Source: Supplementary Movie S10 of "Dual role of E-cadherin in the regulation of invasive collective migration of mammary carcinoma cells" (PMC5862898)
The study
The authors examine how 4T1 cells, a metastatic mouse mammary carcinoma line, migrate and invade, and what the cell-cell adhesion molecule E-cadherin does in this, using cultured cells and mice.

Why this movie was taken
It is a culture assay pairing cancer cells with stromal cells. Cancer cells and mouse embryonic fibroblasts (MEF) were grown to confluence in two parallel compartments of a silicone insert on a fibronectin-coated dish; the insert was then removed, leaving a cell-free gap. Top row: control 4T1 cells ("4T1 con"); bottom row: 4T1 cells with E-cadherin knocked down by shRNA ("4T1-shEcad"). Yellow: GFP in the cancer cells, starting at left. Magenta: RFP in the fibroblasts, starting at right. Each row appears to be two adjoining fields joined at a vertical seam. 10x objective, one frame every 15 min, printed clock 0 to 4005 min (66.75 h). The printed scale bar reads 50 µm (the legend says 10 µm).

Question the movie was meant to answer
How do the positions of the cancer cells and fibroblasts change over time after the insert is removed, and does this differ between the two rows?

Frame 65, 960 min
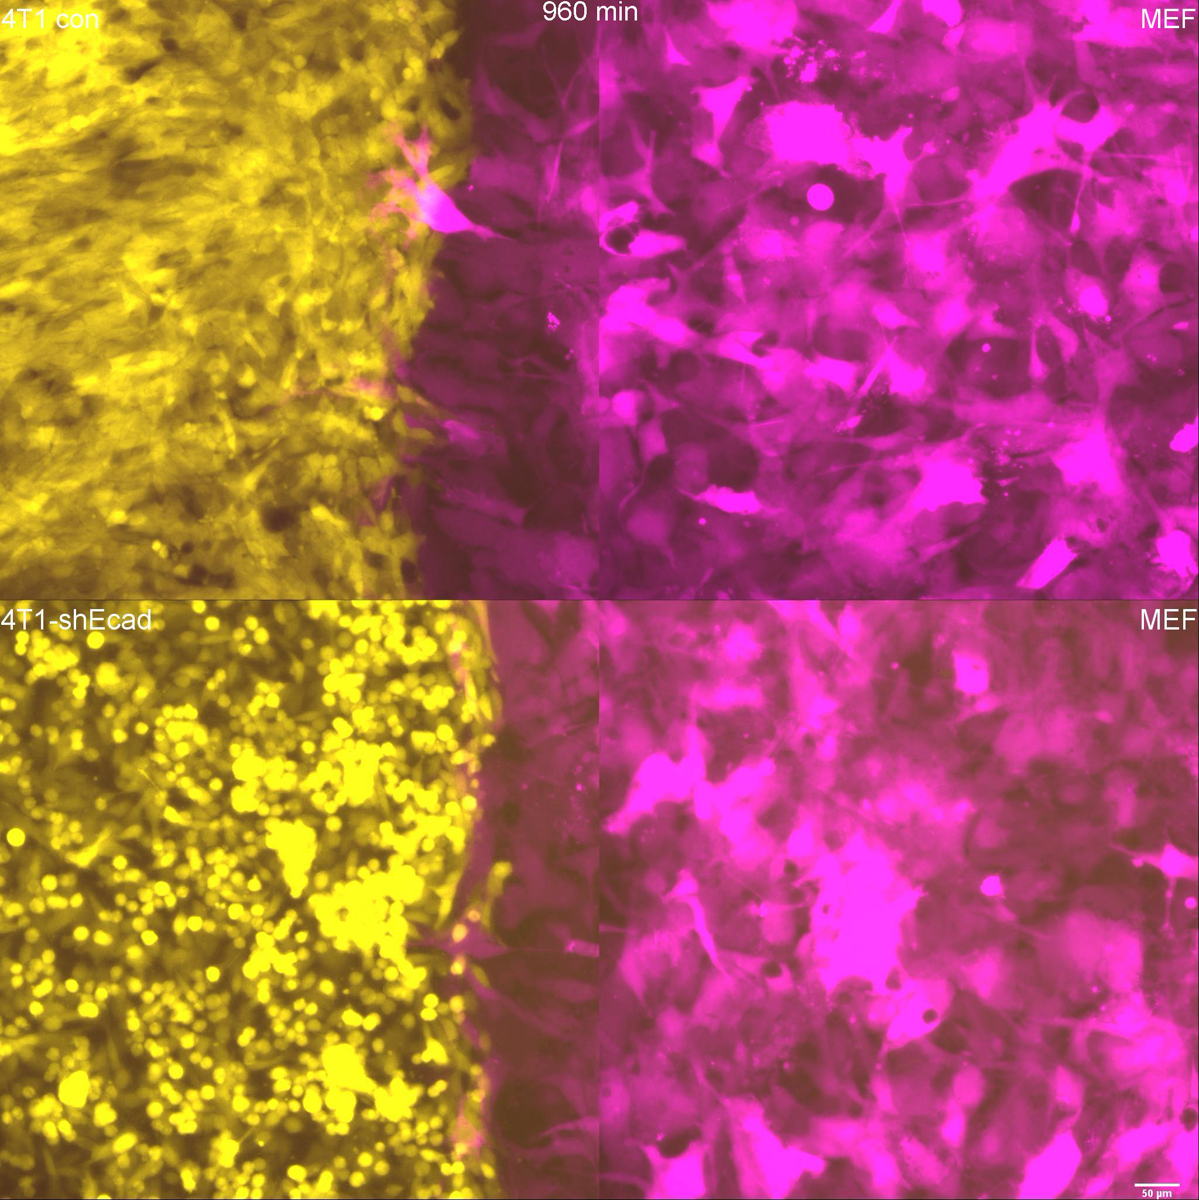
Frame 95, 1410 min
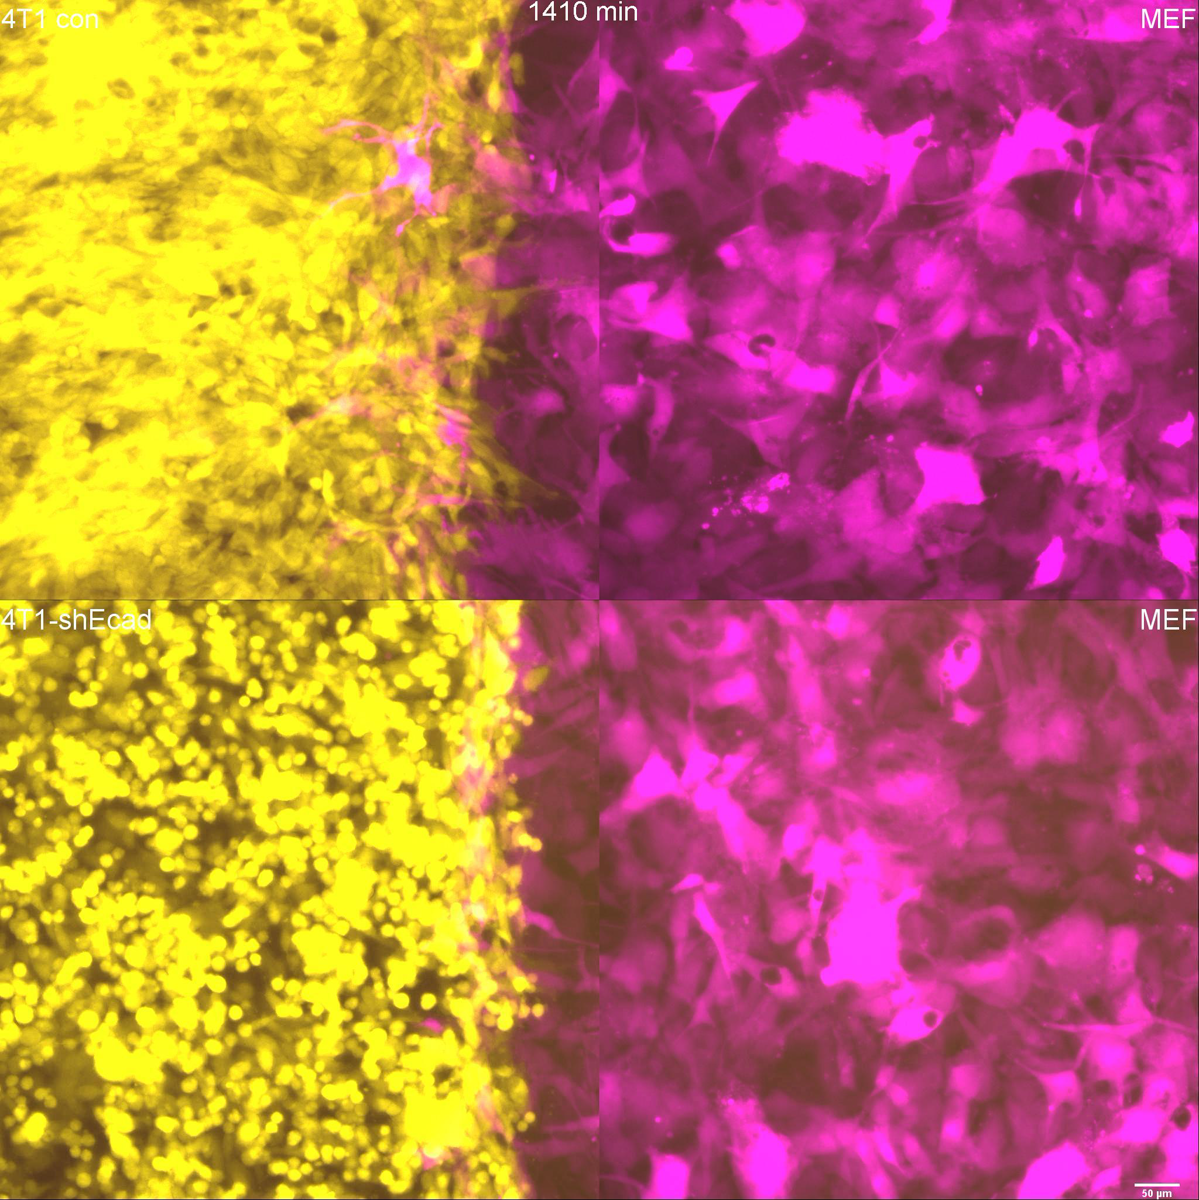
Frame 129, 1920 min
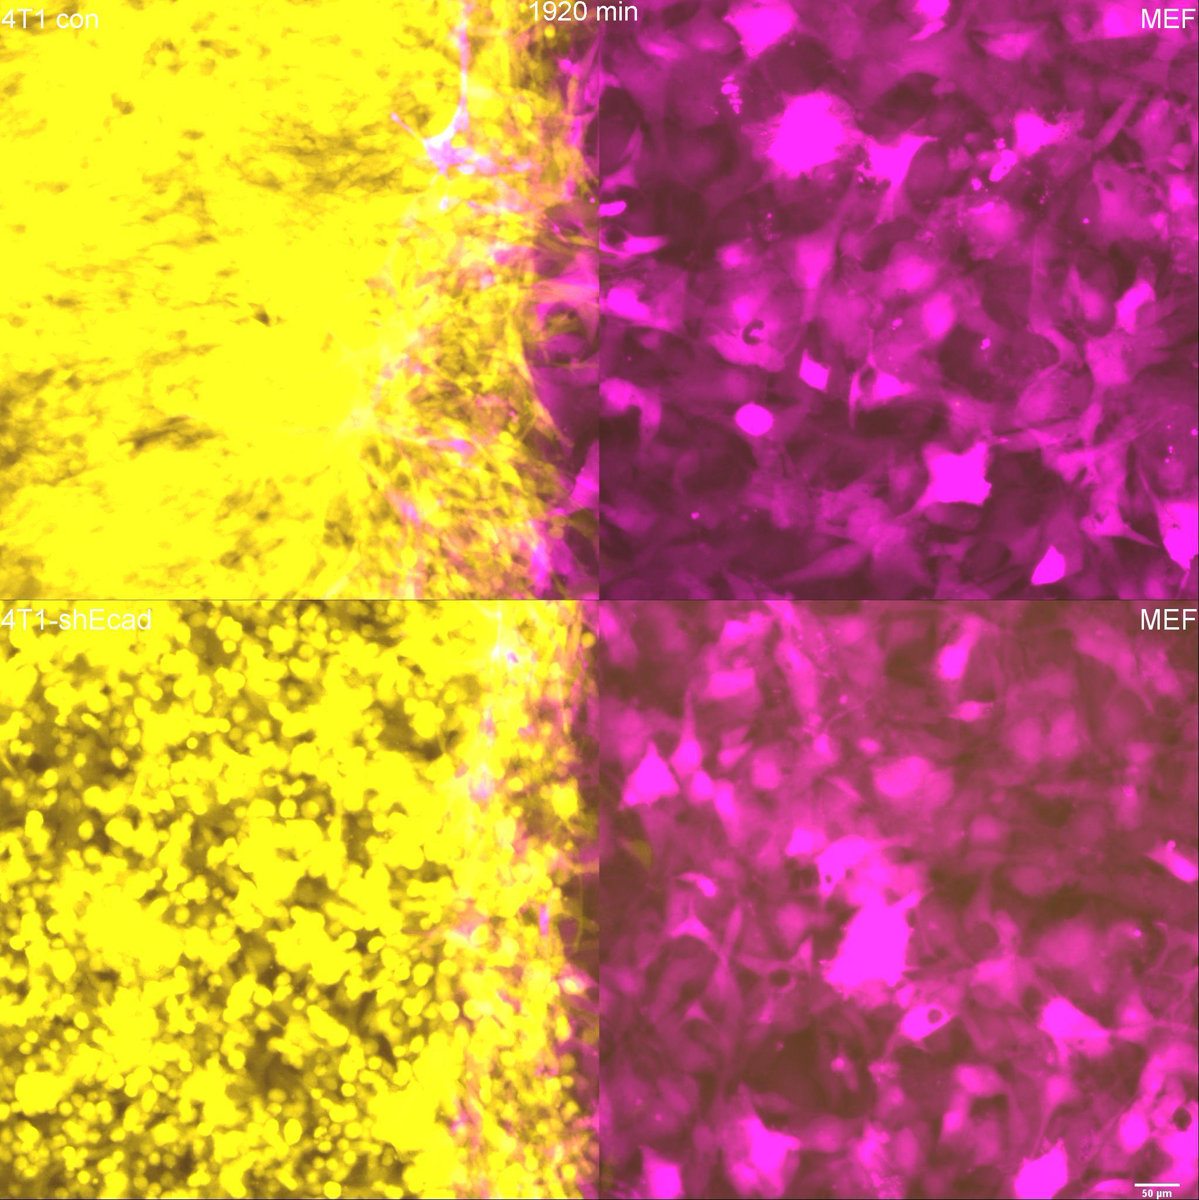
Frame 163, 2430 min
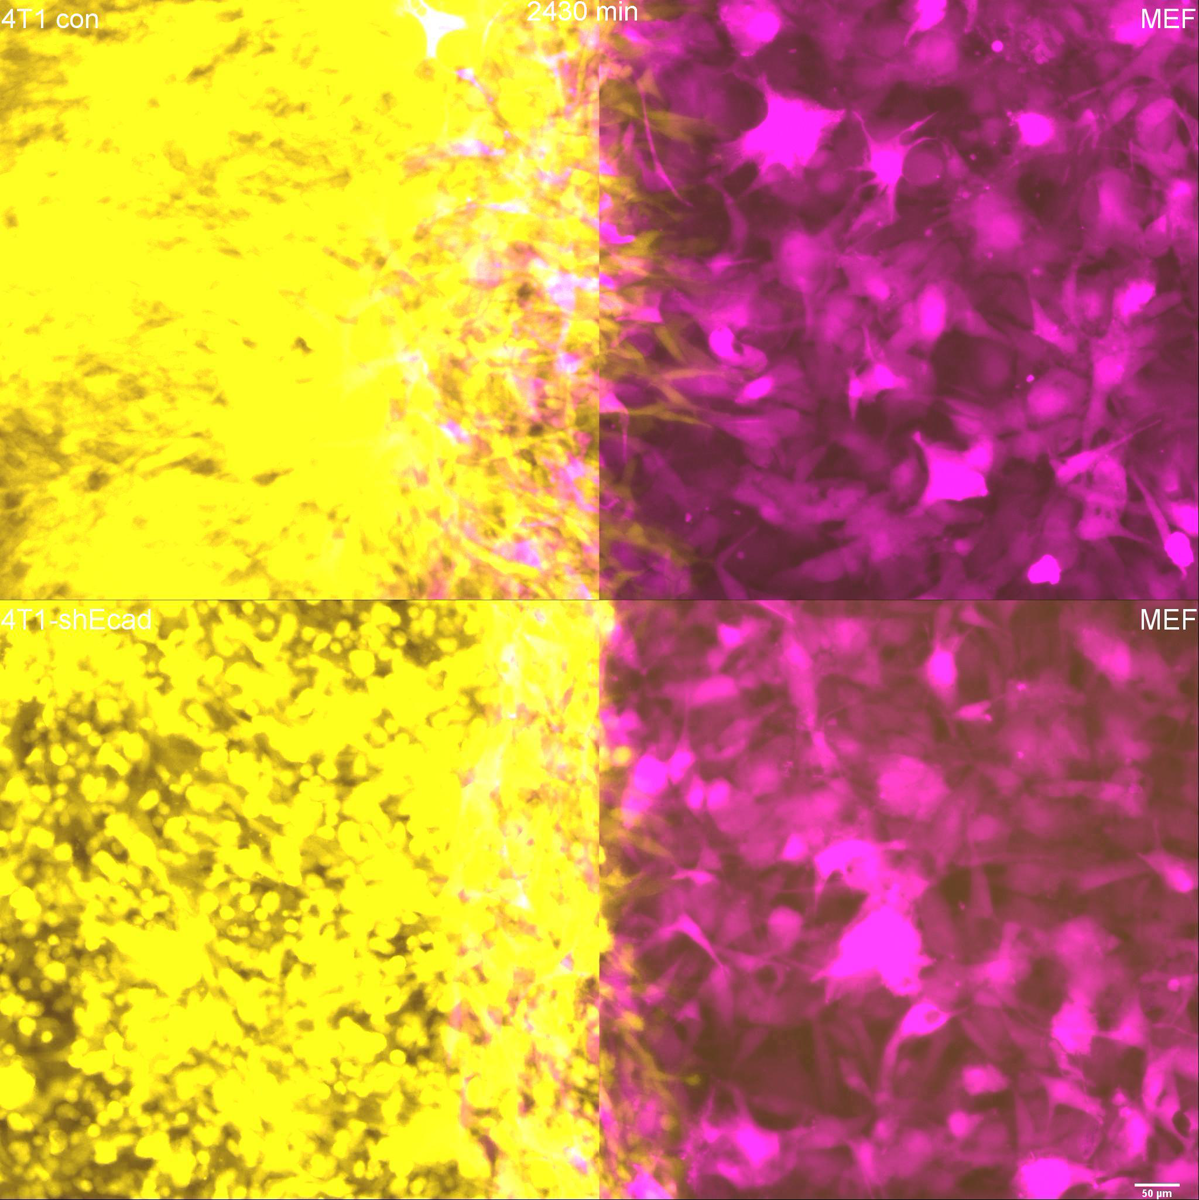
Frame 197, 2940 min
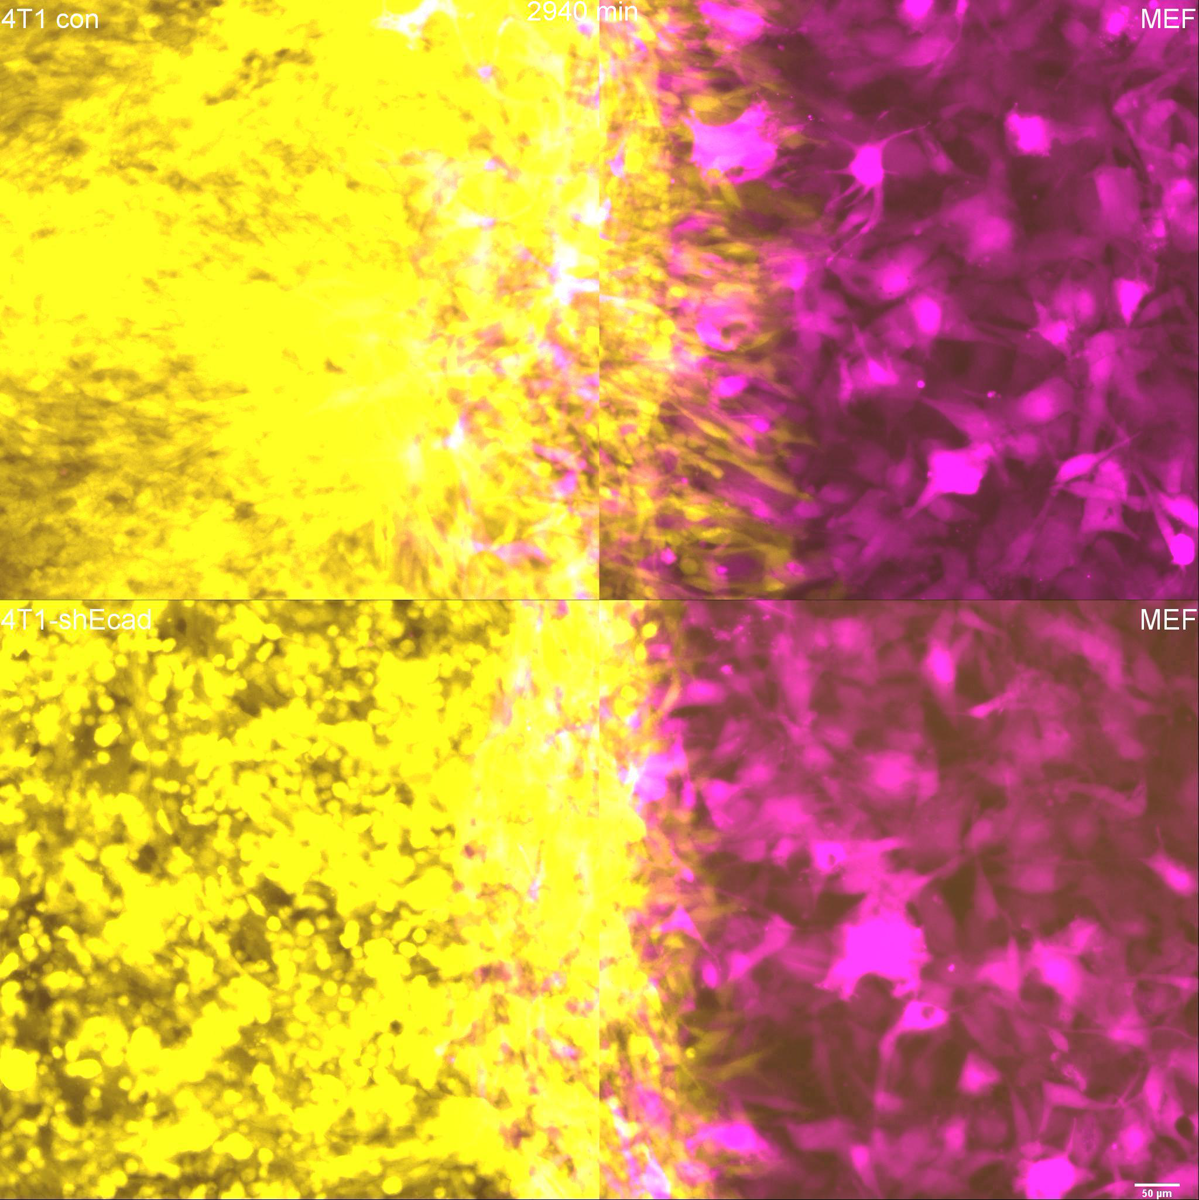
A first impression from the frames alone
Free-space speed and infiltration rank oppositely: knockdown cells cross first, control cells invade deeper. Seen: knockdown cells lead over bare fibronectin (about 390 vs 300 µm by 510 min), but after the gaps close control cells gain roughly 650-700 µm among MEFs against 410-445 µm and finish about 190 µm deeper. Known: cadherin junctions can transmit guidance and force through migrating groups. Inference: E-cadherin may be dispensable or a drag in free space, yet useful when cells must move as streams through another cell population. One field per row, so density and MEF differences could explain it.

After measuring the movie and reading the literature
E-cadherin loss: faster crossing, shallower infiltration (published)
In the one filmed field per condition, breast cancer cells with E-cadherin knocked down cross empty space faster than control cells but then advance more slowly among fibroblasts, which is exactly what the source paper plots in Figure 7B and states in its text.

Several tests are missing: replicate fields, matched densities, a second shRNA and a rescue. The movie has one field per condition, so nothing below separates cause from well-to-well variation.

The first reader's observation is right for these two fields. Cancer cells and fibroblasts face equal gaps of about 500 µm. Knockdown cells start faster, 52 against 33 µm/h over four hours, and meet the fibroblasts sooner, at 12.5 against 15.5 h. This early lead is uneven: four of ten knockdown strips are no faster than control. It also disappears at high detection thresholds if the front must be continuous with the sheet, returning when that rule is dropped; it is plain by eye. The later difference is firmer. After contact the control front gains 698 µm and the knockdown front 452 µm, and no knockdown strip exceeds any control strip. Displacement ranks cross at 21.5 h, and the control finishes 191 µm deeper.

This is the source paper's own result. Figure 7B plots the two curves meeting near 23 h, and its legend says knockdown cells migrate faster at first but infiltrate more slowly. The text gives 50.7 against 33.1 µm/h early and 8.6 against 16.0 late. The Discussion makes the same contrast and offers heterotypic cadherin contact or tether-guided path-finding. Figure 4 shows the knockdown and loss of tethers; the supplement adds no further data on this assay. The first reader's idea that E-cadherin slows free spreading but helps infiltration is the authors' view, and the mechanism is untested here. Density differences can move boundaries between monolayers, the knockdown sheet looks more rounded and crowded, and a later study found minimal effect of E-cadherin knockdown on 4T1 metastatic capacity.

One side note was not in the passages I read. The two populations overlap by 648 µm in the control and 339 µm in the knockdown field. Fibroblasts just ahead of the front drift toward the cancer cells in both rows, faster in the control in all five bands and all three periods. Against a special knockdown effect, both fibroblast edges later retreat, edge values depend on threshold and parallel alignment is weak. Fibroblast belts that restrain cancer cells are already known. This may be consequence rather than cause.

The assigned finding is real and already published.

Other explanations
1. Cancer-cell density, rounding or proliferation. FOR: the knockdown sheet is full of bright rounded cells, the control sheet elongated and coherent; density gradients move boundaries between monolayers (PMC9276766). AGAINST: no measurement; cells were not counted. About 0.3.
2. Different fibroblast response, as contributor. FOR: fibroblast edge, overlap and drift differ; fibroblast belts can restrain cancer cells (PMC10618488). AGAINST: may be a consequence of the cancer cells' behaviour; fibroblasts drift toward the cancer cells in both rows. About 0.35.
3. Unequal fibroblast density or health between wells. FOR: background and fibroblast brightness differ, one field each. AGAINST: starting gaps equal. About 0.2.
4. Imaging or measuring artefact. FOR: the early lead depends on the connection rule at high thresholds. AGAINST: it returns when the rule is dropped, is visible by eye, and the late difference holds at +10, +20 and +40. About 0.03.
5. Heterotypic E-cadherin/N-cadherin contact, offered by the authors. Untested. About 0.2.
These overlap and do not sum to one.

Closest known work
PMC5862898 (source, opened): same movie, same reversal, nearly the same rates. Nothing in the assigned finding is left as new.
PMC11391819 (opened, passages): same line and knockdown; agrees on dynamic junctions, but minimal effect on metastatic capacity; no fibroblast-monolayer test in the passages read.
PMC9276766 (opened, passages): colliding monolayers, density differences move the boundary; E-cadherin not varied in the passages read.
PMC10618488 (opened, passages): nearest for the fibroblast side note; cancer-associated fibroblasts align parallel to the cancer boundary and restrain spreading. What differs: cancer-cell E-cadherin is not varied in the passages read.
PMC3296689 (not opened, abstract opening only): heterotypic breast cancer-fibroblast adhesion through cadherin-23.

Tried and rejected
- My first statement that the early lead holds at every threshold was too strong: with the connection rule it fails at +30 and +40.
- The first fibroblast-drift figures used fixed windows that the control front overran; replaced by windows kept ahead of the front. The tracker recovered a synthetic shift. The idea that fibroblasts ahead of the knockdown front are pushed away is rejected: they drift toward the cancer cells too.
- Seam overlap: inconclusive. First flow script failed on a software argument.
- Cell density was not counted: crowded, saturated cells.
- S8 cannot test infiltration.

